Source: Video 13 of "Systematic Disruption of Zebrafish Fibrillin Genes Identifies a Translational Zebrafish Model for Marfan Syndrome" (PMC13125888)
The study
The authors knock out fibrillin genes in zebrafish with CRISPR/Cas9 and examine the heart and vessels from embryo to adult. They also examine immune cells in embryos.

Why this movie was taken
It is the control for live imaging of neutrophils, to be compared with embryos injected with Cas9 and fbn3 guide RNA (F0 crispants). It shows the tail region of a wild-type Tg(mpx:GFP) embryo at 2 days postfertilization; neutrophils are green. Single panel, tail tip to the right. A z-stack was acquired every 30 s for 2 h. No clock or scale bar is visible in the frames supplied; each distinct image seems to be repeated about three times in the file.

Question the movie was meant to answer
Where are neutrophils in the tail of a control embryo, and how do they move over 2 h?

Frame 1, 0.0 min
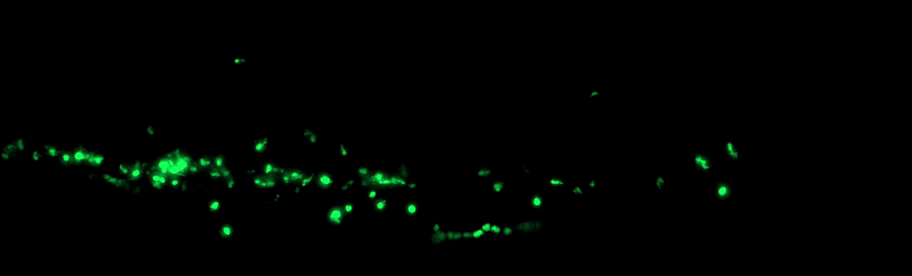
The system is the neutrophil population of a 2-day-old zebrafish tail. At this age the main local reservoir is the caudal hematopoietic tissue, a niche of stromal cells, macrophages and venous endothelium between the caudal artery and vein. Earlier work finds that neutrophils made in this niche mainly stay there, with only a small share arriving from the rostral blood island (PMC10427629), and that Cxcl12a-Cxcr4b signalling helps hold them (PMC6684839). The mpx promoter drives GFP as cells enter the granulocyte lineage, so brightness partly reflects maturity, as well as depth and overlap. This control sets the baseline distribution and motility against which fbn3 crispants, with a presumably altered matrix or vessel bed, can be judged.

Neutrophils already occupy the tail in a graded pattern. Most form a band along the trunk-tail axis, probably the niche, with one dense cluster toward the trunk where individual cells merge in projection; this could be a site of local granulopoiesis or retention. Rounded, bright cells lie on the presumed ventral side, and a few sit alone near the tail tip, with no crowding there to suggest a wound response. A separate ventral row may be cells aligned along a vessel or fin margin, or one travelling cell caught at successive focal planes. Some cells are elongated, suggesting crawling, but one frame cannot show movement.

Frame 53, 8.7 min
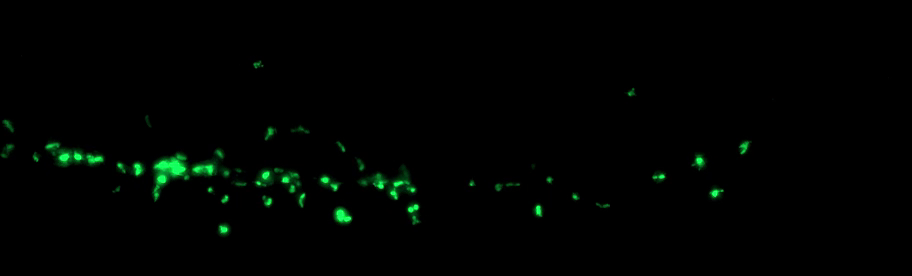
The neutrophils are patrolling with mixed motility: many stay put while others crawl between the band and its surroundings. Two initially rounded ventral cells elongate, at about 2.5 and 5 min; one merges with the band's lower edge and the other stops just beneath it, while another cell lengthens from the band's dorsal edge. This rounding-to-crawling switch is what actin-driven amoeboid migration would produce. Since the caudal niche spans the space between artery and vein, the ventral moves may be redistribution inside it, not entry, and projection cannot decide.

A small cell joins a large bright ventral one by about 3 min, and a lobe reappears at 8.7 min, so this is probably contact and overlap rather than fusion.

The earlier ventral row is gone 30 s later, when a similar streak lies beneath the trunkward band and then also vanishes. Stable lines of cells are therefore unlikely; fast-moving neutrophils sampled at successive planes fit better, perhaps in the caudal vein. Two isolated dorsal cells drift tailward, and the tail-tip cells change shape without converging, arguing against a wound response.

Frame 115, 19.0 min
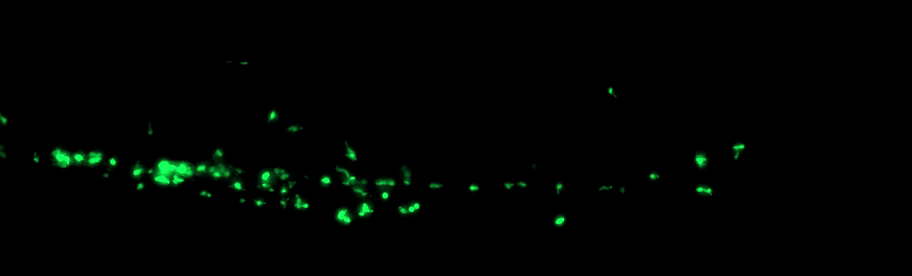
Neutrophils keep patrolling individually without a shared destination, while pairs make brief contacts. The small cell beside the large bright ventral body extends a process by about 15 min, separates by 16 min and crawls tailward. A rounded neighbour below the band elongates toward it, touches it by about 17.5 min and merges with its outline by 18.5 min. This strengthens the contact-not-fusion reading; the large body's changing lobes suggest it may itself be several cells. Dorsal to the band, two elongated cells close on each other by 12 min, then overlap as one spindle. Neutrophils can attract one another through LTB4, but nothing accumulates here, so shared tracks or chance are as likely.

A lobed cell just dorsal to the band crawls farther dorsally between 9 and 14 min, away from the niche. Ventrally, another rounded cell elongates by 12 min and crawls toward the band's lower edge. The isolated dorsal cells now head trunkward, reversing their earlier drift, as expected of meandering surveillance.

Fast passages recur: a bright cell near the tail tip appears only at 12.2 min and a ventral streak only at 12.5 min, both probably neutrophils carried in blood flow.

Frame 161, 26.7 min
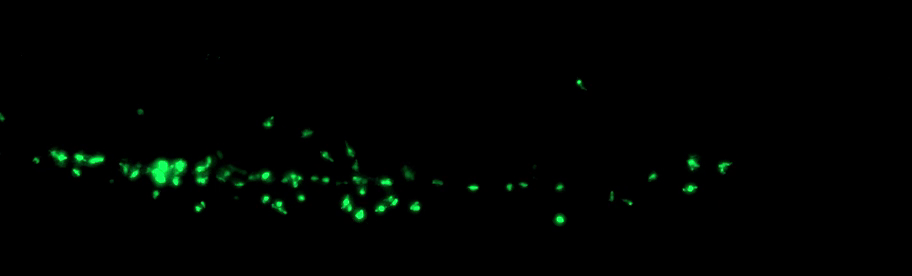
One neutrophil steps out of the band dorsally while most cells hold position. A slender cell leaves the band's dorsal edge between about 22 and 27 min: it first extends a thin process dorsally and trunkward, then its body moves up and a tail trails behind. That sequence is what actin-driven protrusion followed by rear contraction would produce. It stops only about one to two cell lengths from the band, so this is a short excursion so far.

The large ventral body resolves into separate cells from about 20 min, confirming that it was a group. Nearby, several cells join as an irregular clump at 21.5 min, then disperse within minutes, so contacts here remain transient rather than building into a swarm. The dorsal spindle barely moves, but a small body appears beneath it at 26.7 min, perhaps its second cell separating.

The isolated dorsal cell tailward of the band quickens trunkward after about 23 min, whereas the rounded ventral cell below the band's tailward end stays put, so embryo drift cannot explain the difference. The tail-tip cells shift slightly trunkward without accumulating.

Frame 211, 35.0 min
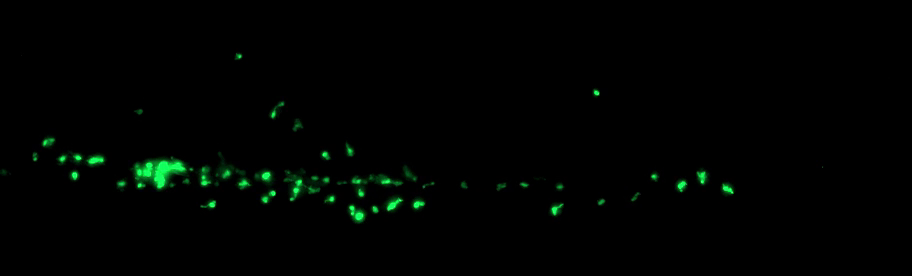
The dense trunkward cluster proves to be a mobile gathering rather than a fixed mass. Its large bright bodies loosen from about 28 min, and by 31 min several small neutrophils are distinct along its trunkward side, some probably arriving from neighbours that lay just trunkward. A cell below it crawls dorsally and trunkward to its lower edge. Retention here therefore seems to be a balance of arrival and rearrangement, although projection may simply separate overlapping cells.

A different transport appears only at 30.0 min: a thin chain of elongated bodies runs from just above the dense cluster far dorsally, bent into a chevron whose point faces the trunk. This is the course of an intersegmental vessel between muscle blocks, so one neutrophil was probably carried along it during a single stack.

Below the cluster, one neutrophil crawls trunkward, compacts, stretches into a thin curved strand at 33.7 min, then gathers its body at the tailward end with a trailing process. It has repolarized, the switch of front and rear that underlies meandering search. The long-stationary rounded cell below the band's tailward end also elongates after about 31 min and edges dorsally, so its rounding was a pause.

Dorsally, two isolated cells reverse tailward and then nearly halt. The tail-tip cells rearrange without recruiting others.

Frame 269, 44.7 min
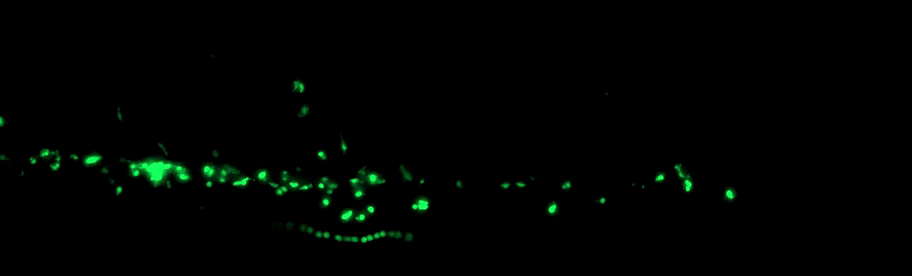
Two kinds of transport run together here: slow crawling and much faster movement, probably in blood flow. At 35.5 min a row of bodies lies just dorsal to the dense cluster, straight along the tail axis. Rows then appear far ventrally at 39.0, 42.5 and 44.7 min on nearly one course, each absent 30 s later. Evenly spaced, similar-sized bodies fading at the ends are what one travelling neutrophil would leave when caught at successive focal planes. The repeated courses suggest vessels, a dorsal one like the caudal artery and a ventral one like the caudal vein. Streaks toward the tail tip at 38.2 and 38.5 min are probably the same kind of passage.

The dense trunkward cluster compacts until about 40 min, then loosens. From its dorsal edge one neutrophil extends a thin process by 39.8 min, and its slender body stands just clear of the cluster by 44.7 min. It has moved only about one cell length, so this is a partial detachment.

The repolarized cell beneath the cluster stretches and crawls tailward and dorsally into the band's lower edge, confirming its new front. Farther dorsally, two cells above the band's middle crawl dorsally from about 34 min, moving away from the niche. Two more isolated cells fade, probably leaving the imaged depth.

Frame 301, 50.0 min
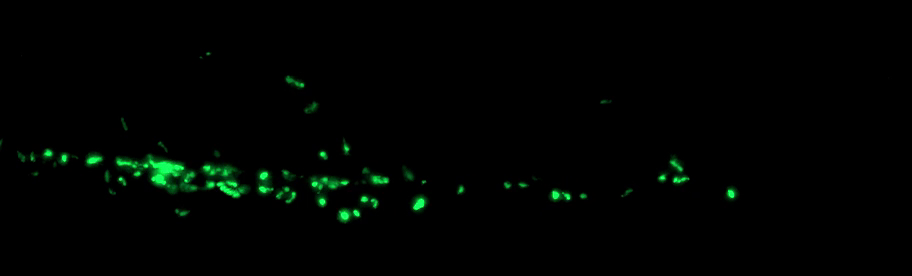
Neutrophils in the niche continue to crawl by stretching and squeezing. At the band's lower edge, an elongated cell, probably the repolarized one, sends a thin process tailward; by 47.3 min a fine thread joins bodies at either end, and by 49.2 min one compact body sits beside a rounded cell farther tailward. This fits a front pulling forward while the nucleus passes a narrow gap, although two touching cells could look the same. A second cell behind it elongates along the same path, perhaps a shared track.

Fast transit recurs. A row lies along the band at 46.0 min, and two far-ventral rows appear only at 46.5 min, on the course used at 0, 39 and 44.7 min. Such repetition favours a vessel, probably the ventral branch of the caudal vein, over loose cells drifting outside.

A bright body stands dorsal to the band at 48.5 and 49.0 min. At 49.5 min it is gone and a streak enters the band just tailward; at 50.0 min stepped lobes lie along the band's lower edge. One neutrophil pausing for about 30 s and then moving on would explain this, but separate cells could too.

Toward the tail tip, three cells draw together, so far only a small local contact.

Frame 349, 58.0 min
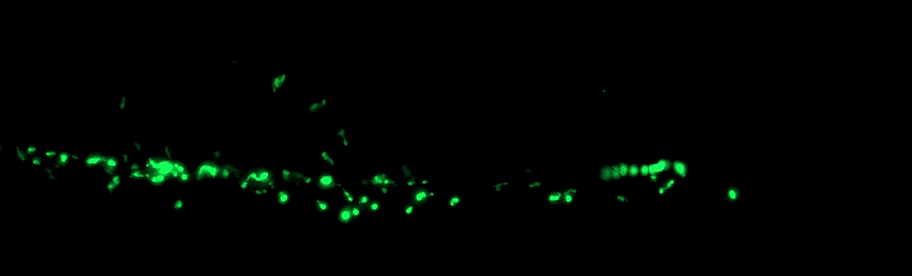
The contact near the tail tip is loosening, so it was not the start of a swarm. Its oblique dorsal neutrophil holds position while its two partners edge trunkward, one of them also ventrally. A fainter cell trunkward of them rounds by 55.3 min and stretches again by 56.7 min, the same pause-and-crawl cycle seen elsewhere.

Fast passages occur along the whole tail. A row crosses beneath the ventral group at 54.5 min, others lie beneath the trunkward band at 55.0 min and below the dense cluster at 55.5 min, and each is gone 30 s later. At 58.0 min a row of similar, evenly spaced bodies overlies the tail-tip group. One fast neutrophil sampled at successive planes is likelier than recruitment of many cells, and its course follows the tail axis, so a vessel is plausible. Whether the oblique cell itself detached or is merely hidden is unclear. The niche's stepped lobes were gone by 50.5 min, so quick transit fits them better than a slow venous cell.

Below the band's tailward end, the once-stationary cell, which had crawled dorsally to meet a smaller neighbour at 46 to 48 min, separates from it again by about 53 min. That pair was a contact, not a division.

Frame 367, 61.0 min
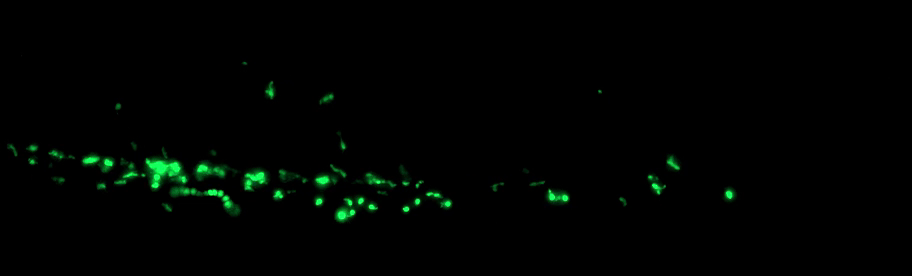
Fast transit and slow crawling continue side by side, and the fast passages share a route. A row of bodies beneath the dense trunkward cluster, bending ventrally at its tailward end, appears at 58.5 min; at 59.0 min it is gone and a streak lies farther trunkward on the same line. A row on nearly the same course returns at 61.0 min. Repeated use of one curved path fits neutrophils carried through a venous channel. The 58.5 to 59.0 min pair would suit one cell moving trunkward, the direction of venous return, but two cells could give the same picture.

Near the tail tip, the oblique neutrophil is still present once the row clears, so it was hidden, not detached; by 60 min it spreads a broad protrusion dorsally. Its ventral partner branches, then gathers its body trunkward with a thin process left behind, as if one of two competing fronts had won. No extra cells remain there, again arguing against recruitment.

The slender cell that stepped out of the band at 22 to 27 min, and has waited beside it since, now stretches and crawls back tailward to the band's edge, so its exit was temporary. The two isolated dorsal cells diverge, consistent with independent patrol.

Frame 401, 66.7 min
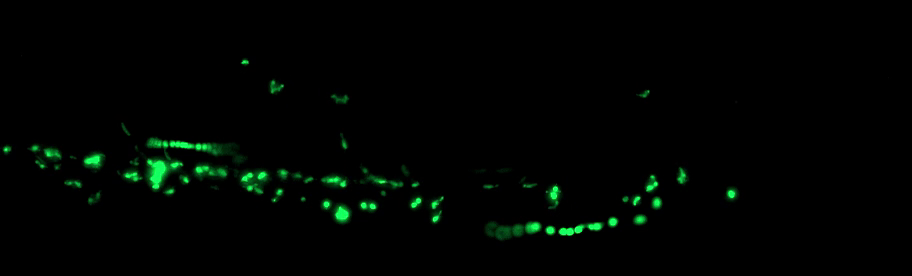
Crawling neutrophils move both toward and away from the niche while other cells pass on two recurring fast routes. An isolated neutrophil dorsal to the dense trunkward cluster lengthens at 62 min and crawls ventrally, ending just short of the band, as a cell returning to the niche would. Near the tail, a small dorsal cell elongates and crawls steadily tailward. Tailward of the dense cluster, a compact group in the band loosens from 63.8 min into several distinct bodies, another transient contact breaking up.

Rows of bodies flash up in single views. Ventral rows at 63.0 and 63.8 min lie end to end on the venous side of the band. At 65.7 min a row lies tailward of the band on the dorsal side, and at 66.7 min one runs along the dorsal course above the dense cluster while a long ventral arc follows the course seen at 0 and 39 to 46 min. The arc bends dorsally near the tail tip, toward the level of the dorsal rows. This is the plan expected of the caudal artery turning into the vein, from which blood drains back through the plexus (PMC6026200). The tail-tip group shows no lasting recruitment yet.

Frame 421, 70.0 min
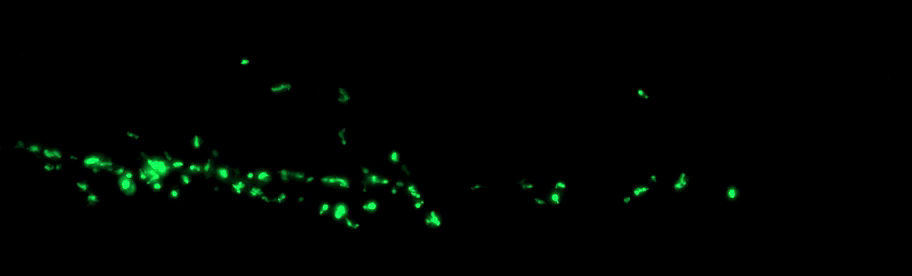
A neutrophil appears to leave fast transport and begin crawling here, a step not seen clearly before. A bright rounded cell appears dorsal to the tailward part of the band at 67.2 min, remains, lengthens within a minute, then creeps tailward and compacts. In other tissues, selectin- and integrin-mediated adhesion stops circulating neutrophils in this way, though a jump in from outside the imaged depth is possible. A second cell appears dorsal to the dense cluster at 70.0 min, on the course of the 66.7 min dorsal row, so a cell carried in the axial artery may have stopped there too. The ventral arc is gone by 67.2 min, and a shorter streak lies nearby on the ventral side at 67.5 min.

Below the band's tailward end, two separate neutrophils draw together by 67.5 min and merge in outline, another contact.

The dense cluster loosens along its trunkward and ventral side from 67.8 min, while a slender cell leaves the large ventral body, process first, by 70.0 min. Toward the tail, a tight group separates, one member crawling trunkward. Dorsally, a lobed isolated cell stretches tailward after 68.8 min, as if one front now dominates.

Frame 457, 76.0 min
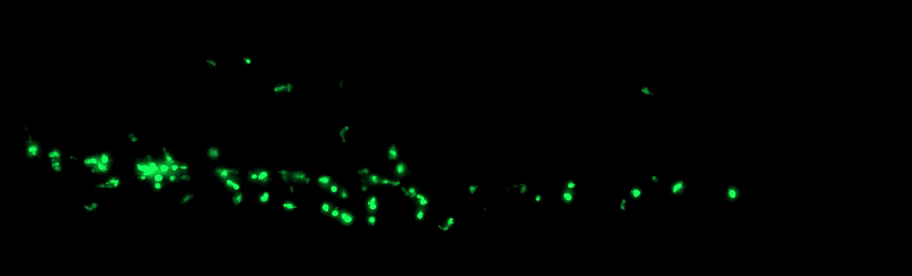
A neutrophil that stopped on the dorsal route leaves again. The bright cell dorsal to the dense cluster holds its place from 70.0 to 72.0 min, shifts dorsally and lengthens at 72.5 min, and is gone at 73.0 min, when a fainter body first appears far dorsally. This fits a cell arrested where an intersegmental vessel leaves the artery and then carried up it, although the two bodies cannot be proved to be one cell.

Below the band's tailward end, the apparently branched body at 70 min parts by 72.5 min into two neutrophils, a rounded one that stays and a thin oblique one, so it was an overlapping pair and not one cell with competing fronts. The thin cell extends ventrally and tailward, bends dorsally at 75 to 75.5 min and gathers its body at that new tip by 76 min, a tight turn. A curved row overlies the pair only at 71 min and a bright body only at 73 min, probably passing cells.

The slender cell from the large ventral body crawls tailward to its rounded neighbour's underside. The dense cluster tightens from 74 min. Dorsal to the band, the presumed arrested neutrophil extends a broad dorsal protrusion at 74 to 75 min, and a second bright cell lies just ventral to it at 76 min, newly arrived or previously overlapping.

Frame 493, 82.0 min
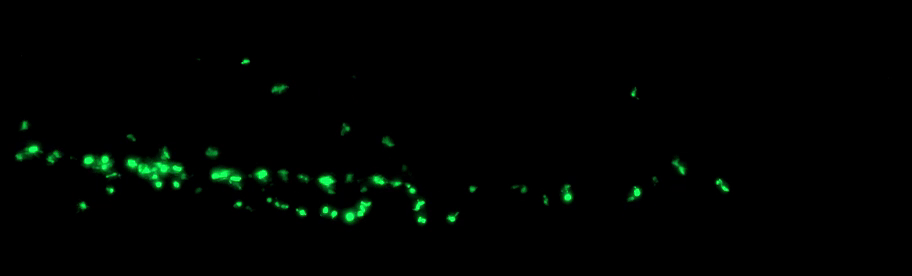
Neutrophils at the tail tip resume crawling, while fast passages cross all along the tail. The two most tailward cells, rounded or compact at 77 min, are both elongated by 78 min; one then stays dorsal of its start and the other edges trunkward. They do not converge, so this is patrol rather than recruitment.

A long row runs along the dorsal, probably arterial, course above the trunkward band only at 76.5 min. Another overlies the tail-tip group's trunkward neighbour at 77 min. Two broad, nearly merged tracks, at 77.5 min through the band's lower tailward part and at 80 min just tailward of it, lie end to end, as if neutrophils cross this channel slowly. Such a path midway between the dorsal and far-ventral courses fits the dorsal branch of the caudal vein.

The bright body beneath the presumed arrested cell is gone by 77 min, so it had not settled. The arrested cell itself dims by 80 min and creeps dorsally and trunkward.

The thin ventral neutrophil shifts its mass to the ventral end by 82 min, leaving a thin dorsal process, so its dorsal front did not persist. At the trunkward edge, a thin process reaches dorsally past the arterial course and is followed by a separate cell at 78 min, probably a true exit.

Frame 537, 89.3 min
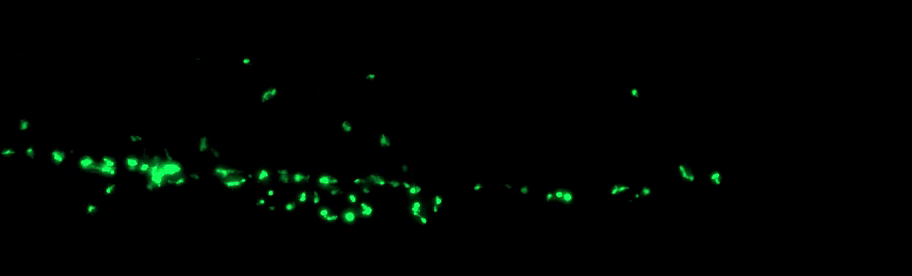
A neutrophil pauses on the dorsal route and then seems to be carried up between the muscle blocks. A row lies along the dorsal course at the trunkward end at 86.0 min. From 86.5 to 87.5 min a second bright body sits beside a slender cell dorsal to the dense cluster's tailward edge, where a cell stopped at 70 to 72 min. At 88.0 min it is gone and an oblique rod lies well dorsal of that place; at 88.5 min a bright body lies farther dorsal and trunkward, then nothing remains. One cell travelling dorsally through an intersegmental vessel fits these steps.

The dense cluster also takes back its edge cell. The slender neutrophil that has stood at its dorsal margin draws its body ventrally from about 84 min, leaving only a thin dorsal process by 89.3 min. A rounded cell below elongates by 88.2 min and lies against the underside a minute later, while the bright bodies merge into a tighter mass, probably another transient gathering.

The ventral group loosens from 87 min, with several rounded cells now spread toward the band. A cell below the band's tailward end crawls trunkward, then dorsally toward its neighbours. Toward the tail tip, a partner closes on a rounded cell and a neighbour crawls trunkward, but no crowd forms.

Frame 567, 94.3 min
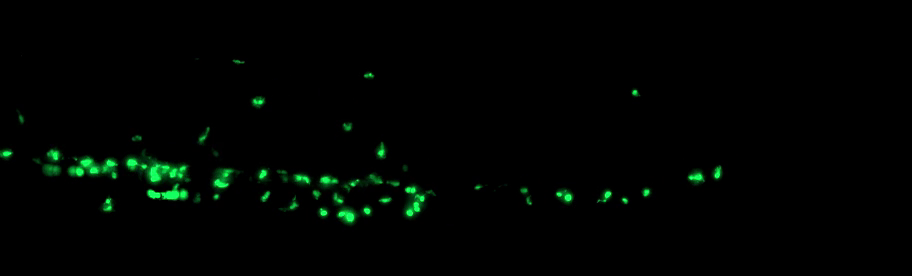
Neutrophils crawl back into the niche from its ventral side while others pass through quickly. Below the trunkward part of the band, one cell extends a thin dorsal process at 91 min; by 91.8 min its body has moved up and trails a tail, and it then compacts against the band's underside. A more ventral neighbour stretches tailward at 91 min, gathers its body at that end, then protrudes dorsally by 94.3 min, so it has turned toward the band.

The dense cluster's large bright body breaks into several smaller ones from 93.5 min, so the tightening seen earlier was again transient.

Bright bodies flash within the trunkward band at 90.2 min and at its edge at 92.7 min. At 94.3 min a nearly merged row lies beneath the cluster, near the earlier passages, which favours a recurring ventral route, probably venous.

Dorsally, one isolated cell compacts and moves trunkward while another elongates and creeps ventrally. Near the tail tip, the oblique cell contracts and edges toward its neighbour, but no others join.

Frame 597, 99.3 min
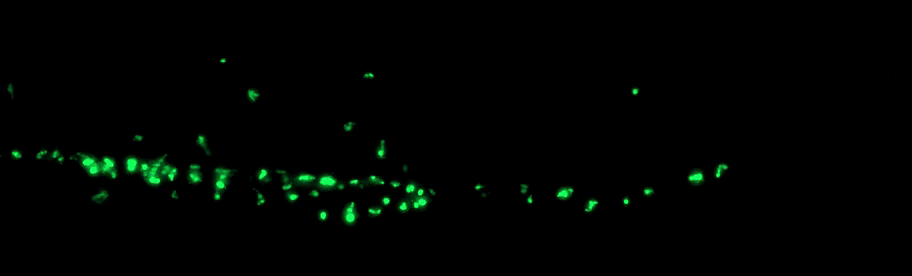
The dense cluster sheds neutrophils tailward along the band. Its bright core subdivides from about 96.8 min, and two cells on its tailward side stretch and draw away, leaving a clear gap by 99.3 min. A thin process also projects from its dorsal edge at 99.3 min, perhaps the start of another exit. Adhesion here seems weak enough for cells to crawl apart. The ventral row is gone by 95.2 min, so its crowding did not slow that passage into arrest.

The ventral cell that had protruded toward the band instead compacts until 96.8 min, then extends and crawls trunkward and slightly dorsally, so its turn toward the niche did not last.

Dorsally, two isolated cells move trunkward, one also dorsally. Toward the tail tip, a lobed body straightens, then shifts trunkward and ventrally by 99.3 min, while the most tailward cell extends a bent front tailward. These opposing movements indicate independent patrol without a shared attractant.

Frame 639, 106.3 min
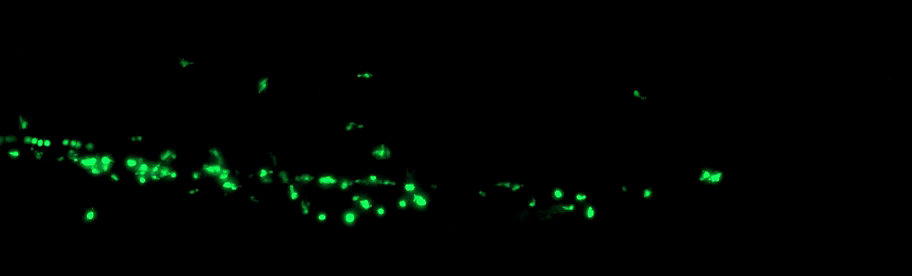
Neutrophils enter and leave the niche together, by separate crawling cells. Dorsal to the band, a slender neutrophil draws its body ventrally and tailward from about 101 min and merges with the band's edge. Farther tailward, another cell sends a thin dorsal process at 104 min, and a faint strand lies clear of the band by 105 min, probably an exit. Below the band, two joined bodies part by 101.7 min: one crawls trunkward into the niche group, while the other moves ventrally, rounds up, then thins.

Beneath the dense cluster, the cell that had been crawling trunkward compacts by about 101 min and later edges ventrally, another lost heading.

The two most tailward neutrophils, separate so far, draw together from 104 min and touch by 105 min. No third cell joins, so this is probably a chance contact.

A row of bodies dorsal to the trunkward band appears only at 106.3 min, supporting a fast, probably vascular, dorsal route.

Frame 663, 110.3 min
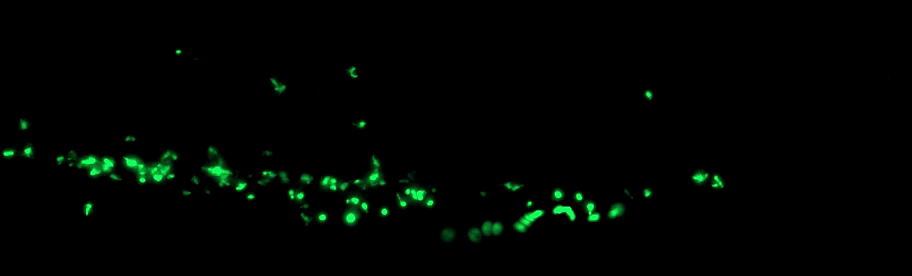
Neutrophils stop briefly and then rejoin fast transit, the reverse of the arrest inferred earlier. A bright rounded cell appears beside the small cell toward the tail tip at 108 min, stays through 109.7 min, and is gone at 110.3 min. A row of bodies then starts close to its place and runs trunkward and ventrally along the ventral course, nearly merged near that start and more separate farther on. I read this as one cell losing its hold and accelerating trunkward, the direction of caudal venous return, though a different passing cell could have made it.

On the dorsal route, another bright cell appears at 107.0 min where cells stopped at 70 and 86.5 min, lengthens dorsally at 107.5 min, and is gone at 108.0 min, when a new slender body lies far dorsally. The repeated stopping place and direction suggest the mouth of an intersegmental artery. Other rows, dorsal at 106.3 min and beneath the trunkward clusters at 107.7 min, vanish by the next view.

Crawling continues. Dorsal to the band, a neutrophil, probably the earlier presumed arrested one, draws ventrally and merges with the band by 110.3 min, leaving a thin dorsal process. The two most tailward cells separate from about 109 min, confirming a transient contact.

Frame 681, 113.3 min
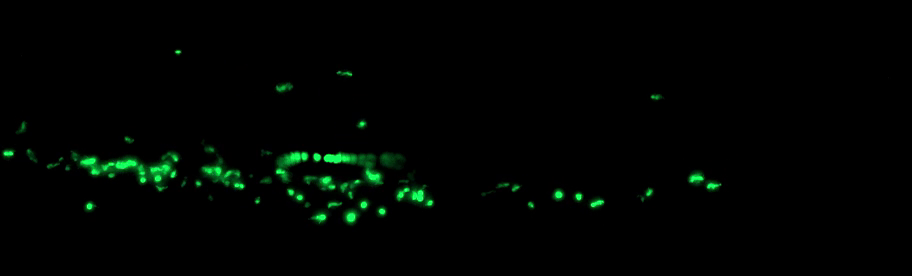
Slow crawling and fast passages again run side by side. The ventral row is gone by 111 min, no bright rounded cell returns, and a streak lies at the trunkward end of the ventral course at that moment. This fits departure and carriage toward the trunk, although the streak could be another cell. At 113.3 min a crowded row arches over the tailward band on the dorsal course, bright in the middle and fading at both ends, as one neutrophil would look crossing the focal planes. Its bodies overlap except around a gap, so the cell probably moved slowly and unevenly, perhaps in pulsatile arterial flow or touching the vessel wall.

Beneath it, two joined ventral cells part by 111.3 min: one stretches trunkward, while the smaller later edges dorsally toward the band. A faint branched neighbour extends toward a rounded cell and by 113.3 min has merged with its outline, probably contact. At the band's tailward end, the thin dorsal process retracts by 112.3 min, completing that cell's entry.

Several bodies bridge the dense cluster's gap at 112.3 min, leaving one elongated bright body at 113.3 min, either a brief arrest or local overlap.

